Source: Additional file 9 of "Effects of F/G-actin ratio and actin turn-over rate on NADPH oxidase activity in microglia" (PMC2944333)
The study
The authors alter the actin cytoskeleton of the mouse microglia cell line Ra2 with toxins, LIM kinase-1 (LIMK1) expression or cofilin knock-down, and compare actin state and turnover with superoxide production.

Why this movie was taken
It is an example of fluorescence recovery after photobleaching (FRAP) in live Ra2 cells expressing β-actin-YFP (green, reports actin) and a low level of kinase-dead LIMK1-D406A (LIMK1-DN80). LIMK1 normally inactivates cofilin, which severs actin filaments. From the file order (a, b, c) this should be movie c, where the bleached region covers the plasma membranes of two opposing cells; the frames carry no label to confirm this. Single confocal plane (0.8 µm). Per the methods, two baseline images precede bleaching of a circular region 6 µm (43 pixels) across, then images follow every 5 s for 2-3 min; the file has 17 frames and no printed clock or scale bar, so its exact timing is unsure.

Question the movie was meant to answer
How does actin fluorescence in the bleached membrane region behave over time after the bleach?

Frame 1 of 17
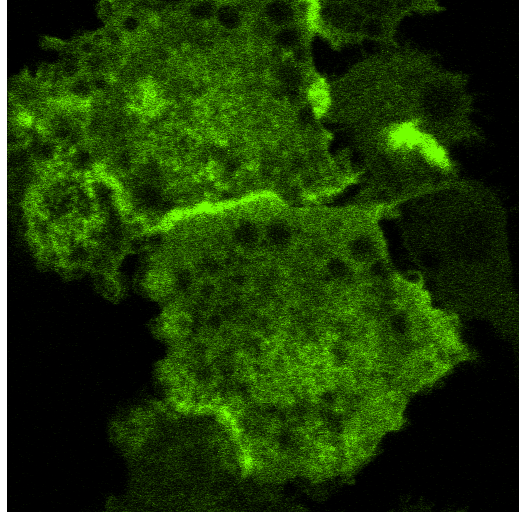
These Ra2 microglia keep part of their actin as diffusing monomers and part as filaments, concentrated in the cortex beneath the plasma membrane. Filaments typically grow at barbed ends facing the membrane, while cofilin severs older ones and returns subunits to the monomer pool. LIMK1 restrains cofilin by phosphorylating it. The kinase-dead form expressed here cannot do so and may blunt endogenous LIMK1, though at a low level its effect could be small.

β-actin-YFP reports total actin, so the haze through each cell body is probably monomer plus fine filaments, while the strongest accumulations are probably filament-rich. The two large cells in the centre press together along a bright actin band, probably two apposed cortices too close to resolve. Other contacts and ruffle-like folds are also enriched, and a dimmer neighbour, probably expressing less reporter, holds a dense actin patch. Round actin-poor spots are probably vacuoles or macropinosomes.

The contact band is continuous with no bleached gap, so this appears to be the pre-bleach state. Bleaching will destroy YFP fluorescence but should leave the actin in place. Free monomers should re-enter within seconds, whereas filament-bound signal should return only as bleached subunits are exchanged, so recovery will report cortical turnover.

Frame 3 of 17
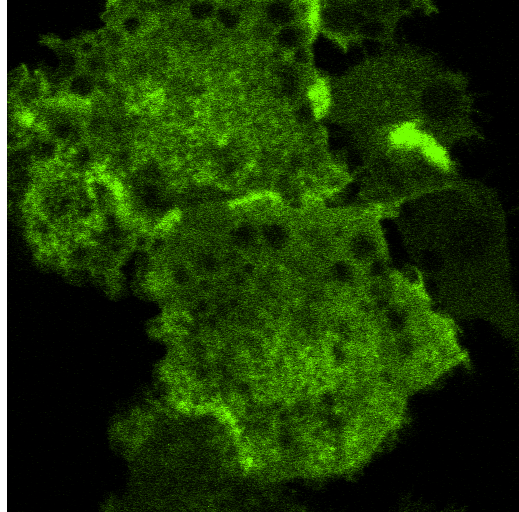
The bleach has switched off YFP in the middle of the contact between the two large cells, and free and filament-bound actin begin to separate by mobility. The band was intact one frame earlier. Now its central segment falls to the level of the cytoplasm around it, losing over four-fifths of its enrichment, while both ends stay bright, confirming the pre-bleach reading and fitting movie c.

The cytoplasm within about 3 µm on either side has also lost roughly 40% of its signal, and the dimming fades gradually beyond the bleached circle. Bleached monomers have probably already mixed with each cell's own pool, but that pool has not yet refilled. The cortical filaments hold their bleached subunits longer, so the gap in the band ends abruptly.

No cleft opens between the cells here, so the contact has probably not torn. Laser damage to filaments cannot be excluded from this frame alone, but the ruffle-like fold beside the contact and other free margins are still reshaping, so the cells remain active.

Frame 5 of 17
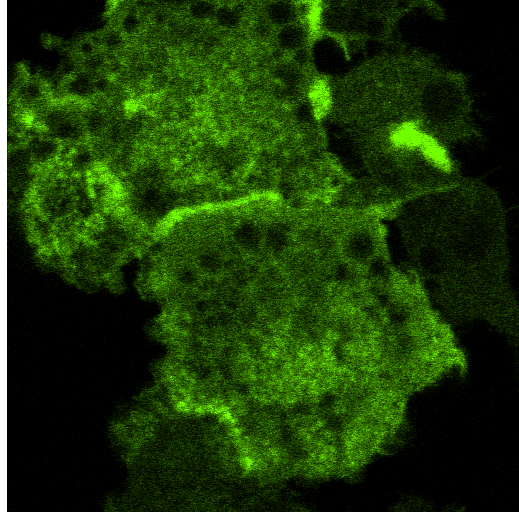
The contact cortex is rapidly exchanging its bleached actin for fluorescent subunits. A faint line spans the gap one frame after the last note, and now the band is continuous and has regained about two-thirds of its lost signal, within about 10 s if frames are 5 s apart. The signal returns along the whole segment together, somewhat more slowly toward its pointed end, rather than creeping in from both bright flanks. This favours local incorporation from the monomer pool over sideways sliding of filaments. The cytoplasm alongside refills over the same frames, so monomer supply may also limit the pace. The restored line is thinner than before the bleach, so perhaps the zone nearest the membrane renews first.

This recovery argues against lasting laser damage. Such fast turnover is compatible with active cofilin, but without a control it cannot be credited to kinase-dead LIMK1.

Beyond the band, the slit between the upper cell's corner and the lower cell, still open at the last note, closes. A diffuse actin patch in the upper cell condenses into a compact focus, and a thin process curves around the space beside the dimmer neighbour.

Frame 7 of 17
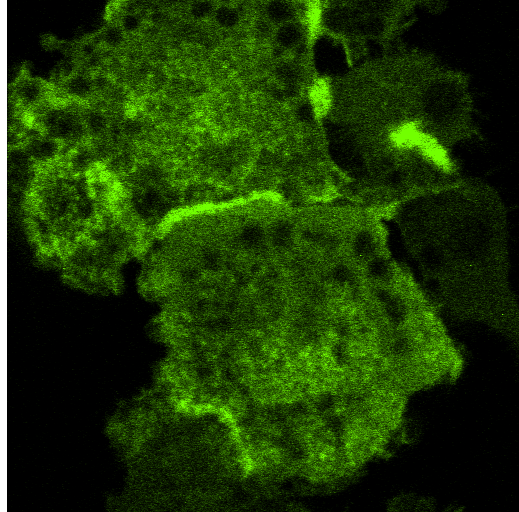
The contact cortex has refilled its bleached segment and again carries a continuous actin band, with the middle as bright as its flanks and over 90% of its pre-bleach signal. The refilled segment widens toward its original thickness over about 10 s if frames are 5 s apart, so the deeper cortex may renew just after the thin first line. Near-complete recovery implies that few filaments there hold their subunits for long. The flanks, which had also dimmed after the bleach, gain signal too but do not clearly exceed their earlier level, so exchange explains the gain without needing net assembly.

Elsewhere, the compact focus in the upper cell loses much of its enrichment, mainly in the last step, so its filaments probably disassembled or left the plane. A dark gap between this cell and the dimmer neighbour, below their bright wedge of actin, widens as the edges draw apart. The hooked tip of the lower cell's free corner has become blunter. The neighbour's dense patch keeps its shape, but since it was not bleached, this steadiness says nothing about its turnover.

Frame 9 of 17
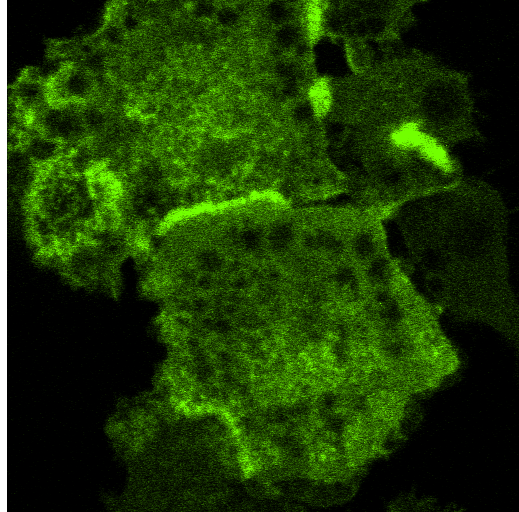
The contact cortex approaches a steady state: the bleached segment edges up to nearly its pre-bleach signal, and the flank toward the dimmer neighbour, which had stayed dim after the bleach, also refills. Exchange has probably replaced most of the bleached subunits. Assembly and disassembly presumably continue, but with both pools now fluorescent, this turnover no longer shows.

Beyond that end of the band, the two large cells part again where their contact carries little actin. The slit that closed during recovery reopens as a thin line, then widens as the upper cell's corner draws back. An opening was already present here before the bleach, so this looks like recurring local detachment and contact rather than laser injury, though a shift in the optical section could contribute. Above it, the dark gap between the upper cell and the dimmer neighbour begins to fill with faint signal, probably from a spreading edge.

At the upper cell's outer margin, diffuse actin sharpens into a C-shaped rim partly enclosing an actin-poor space. This is probably a curling ruffle or macropinocytic cup; closure is not visible. The lower cell's far margin also shows a dim lobe, perhaps a thin lamella spreading.

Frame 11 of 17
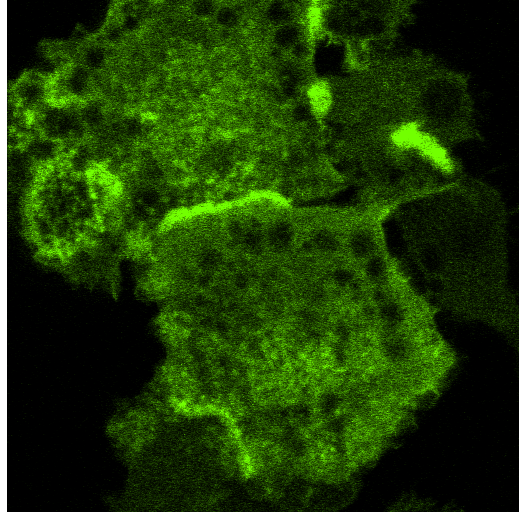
The contact cortex holds its actin plateau: the bleached segment still matches its flanks through both steps, with no renewed gap or steady further gain. This supports near-complete exchange, leaving little sign of a large, slowly exchanging filament fraction, although the brightest signal reaches the display ceiling and could hide a small one. The band bows slightly more toward the upper cell near its end and brightens there, so the junction can change shape while staying actin-rich.

The slit lengthens by about 3 µm, unzipping the actin-poor contact back almost to the end of the band, while it widens only a little. This sustained separation probably reflects contraction or weak adhesion where cortical actin is sparse. Above it, the dark gap between the upper cell and the dimmer neighbour fills almost completely with faint, uneven signal, probably a thin edge spreading across it or rising into the section.

The C-shaped rim at the upper cell's outer margin keeps its open shape and does not visibly close, so no macropinosome is seen to form in this plane. Beside the dimmer neighbour, the thin process broadens in the last step and the space's upper edge turns jagged, probably through fresh small protrusions.

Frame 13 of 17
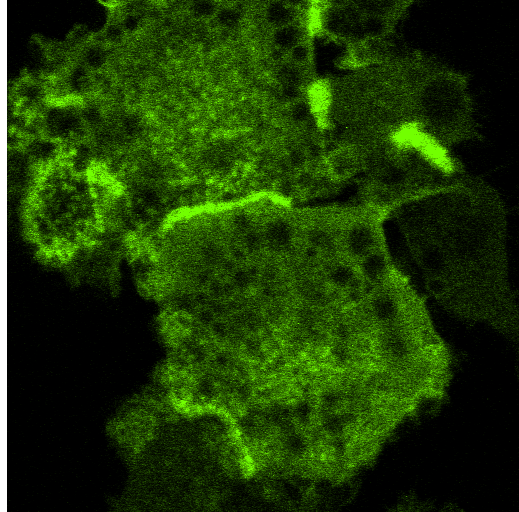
The contact cortex stays bright and continuous, with no gap returning at the bleached site, while its actin band narrows slightly, mostly in the last step. The bleached segment and the flank beside the slit thin by about a tenth to a seventh, and the other flank less. The change is close to what the image can resolve, so it may reflect a small shift in assembly balance, compaction, or a contact turning more upright in the section; it is not failed recovery, since an adjacent unbleached flank changes too.

The slit widens little more and still stops at the end of the band, so separation is slowing. The upper cell's pointed corner, bordered by the filled gap, gives way to the faint curved outline of a rounded lobe against the dimmer neighbour, probably a new protrusion or overlap at their contact. Just above, the wedge of actin extends along the border by about 1.5 µm, probably through local assembly.

At the outer margin, the C-shaped rim loses its upper arm while the lower part brightens into a short bar, favouring a transient ruffle. The lower cell's pointed far corner also blunts, and the gap to its dim neighbour lengthens, suggesting edge withdrawal there.

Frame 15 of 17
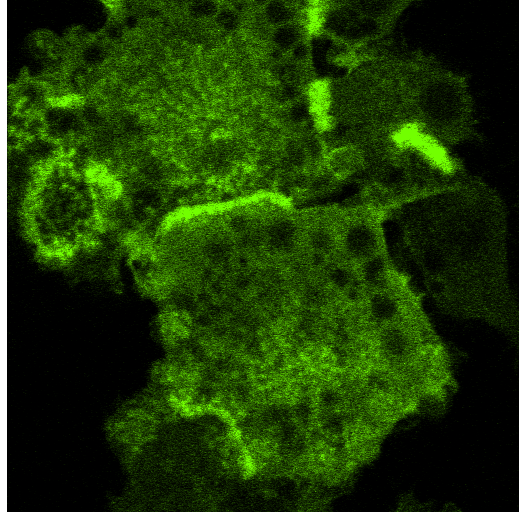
The contact cortex holds its plateau: the bleached segment stays filled, and its width and brightness barely change over these two steps. Only the flank farthest from the slit thickens slightly, on the lower cell's side. The slight narrowing in the last note therefore did not progress, and the band as a whole appears balanced between assembly and disassembly.

Just beyond the band, the slit hardly changes in length or width, so separation of the two cells has stalled. Faint signal enters the gap between the lower cell and its dim neighbour, perhaps from a thin lamella.

On the upper cell's border with the dimmer neighbour, the actin wedge broadens at its tapered end, and the outline of the rounded lobe below it brightens, consistent with local assembly. The process beside the nearby space spreads into it, and the space shrinks strongly. Along the upper cell's outer margin, a rounded lobe replaces a pointed edge, probably a new ruffle or small protrusion.

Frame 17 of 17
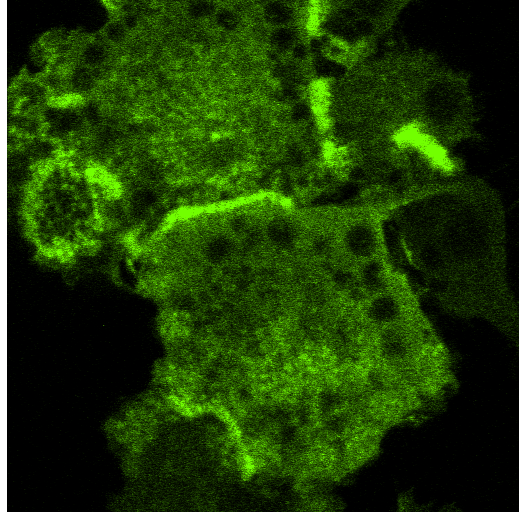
The contact cortex ends the movie still filled: the bleached segment remains continuous and about as bright as its flanks, roughly 70 s after the bleach if frames are 5 s apart. Its width does not change measurably in these last steps. Recovery within about 10-20 s, followed by a lasting plateau, indicates rapid turnover of most cortical actin, although quantifying a small immobile fraction or any effect of kinase-dead LIMK1 needs unclipped intensity curves and controls.

Just below the wedge on the upper cell's border with the dimmer neighbour, the faint rounded lobe gains a bright actin focus in two steps, probably by new local assembly at the contact. The process above the wedge spreads across most of the remaining space and encloses a small actin-poor hollow, perhaps a folding ruffle. The slit fills for about 1-2 µm next to the contact band while its wide part stays open, so the upper cell's edge is re-advancing at that end, or tilting into the section. Across the gap from the lower cell, a thin actin line brightens along the dim neighbour's edge, probably a small ruffle or cortical assembly.

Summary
Ra2 microglia continually exchange actin between a diffusing monomer pool and filaments concentrated in the cortex and at cell contacts. Assembly probably adds subunits near the membrane, while disassembly, aided by cofilin, returns them.

At the start, two large cells share a continuous actin band along their contact. By frame 3 the bleach has removed the signal from its middle, and nearby cytoplasm has lost about 40%, a dimming that fades beyond the circle, consistent with mobile monomer. The segment regains about 40% of its lost signal by frame 4, two-thirds by frame 5 and over 90% by frame 7, when it matches its flanks. At 5 s per frame, that is roughly 5, 10 and 20 s after frame 3. It then stays filled to frame 17, about 70 s after frame 3, with only small changes in width. Meanwhile the cells remodel elsewhere: a ruffle forms and flattens, a slit beside the band closes and reopens, a gap to the dimmer neighbour fills, and actin extends along that border.

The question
Actin fluorescence in the bleached contact falls sharply, returns within a few frames, and then holds a plateau. Frames 1-2 show the intact band, frame 3 the gap, frames 4-7 the recovery, and frames 9-17 the plateau. The signal returns along the whole segment together, somewhat slower at one end, favouring local subunit exchange over filaments sliding in from the flanks.

The movie answers clearly in qualitative terms but only partly in quantitative ones. Fifteen post-bleach frames at 5 s cover less than the stated 2-3 min, so the timing is uncertain. The cytoplasm refills alongside the band, so the rate mixes monomer supply with filament exchange. The brightest band signal reaches the display ceiling, which could hide a small immobile fraction. The two cortices cannot be separated, and without a control the speed cannot be attributed to kinase-dead LIMK1.

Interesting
1. The actin-rich band occupies only part of the contact. Beyond its end a slit is open in frames 1-3, closes by frame 5, reopens from frame 8 and lengthens until it reaches the band by frame 11, where it stops. Cortical actin may mark or support stronger adhesion. Confidence is high for the pattern, low for the cause. Imaging a membrane dye and adhesion markers in z-stacks, with local actin disruption, would test this.

2. Actin extends down the upper cell's border with the dimmer neighbour, and a new focus appears in a rounded lobe below it (frames 11-17), after the gap there fills, while the neighbour's dense patch barely changes. Contacts may trigger assembly, and the patch may be stable or in rapid balance. Confidence is high for the changes, low for the mechanism. Arp2/3 or formin inhibition and bleaching each structure would help.

3. A rounded lobe at the upper cell's margin changes from mottled actin to a clearer ring around an actin-poor centre (frames 1-17), and the rim moves outward by about 1-2 µm. Rat microglia form large rings of podosomes in their lamellae, called podonuts (PMC3423073), and this persistent, mottled ring may be one; a circular ruffle or large cup remains possible. Confidence is high for the change, low for its identity. Talin or Arp2 staining, fluid-phase dextran and z-stacks would distinguish these.

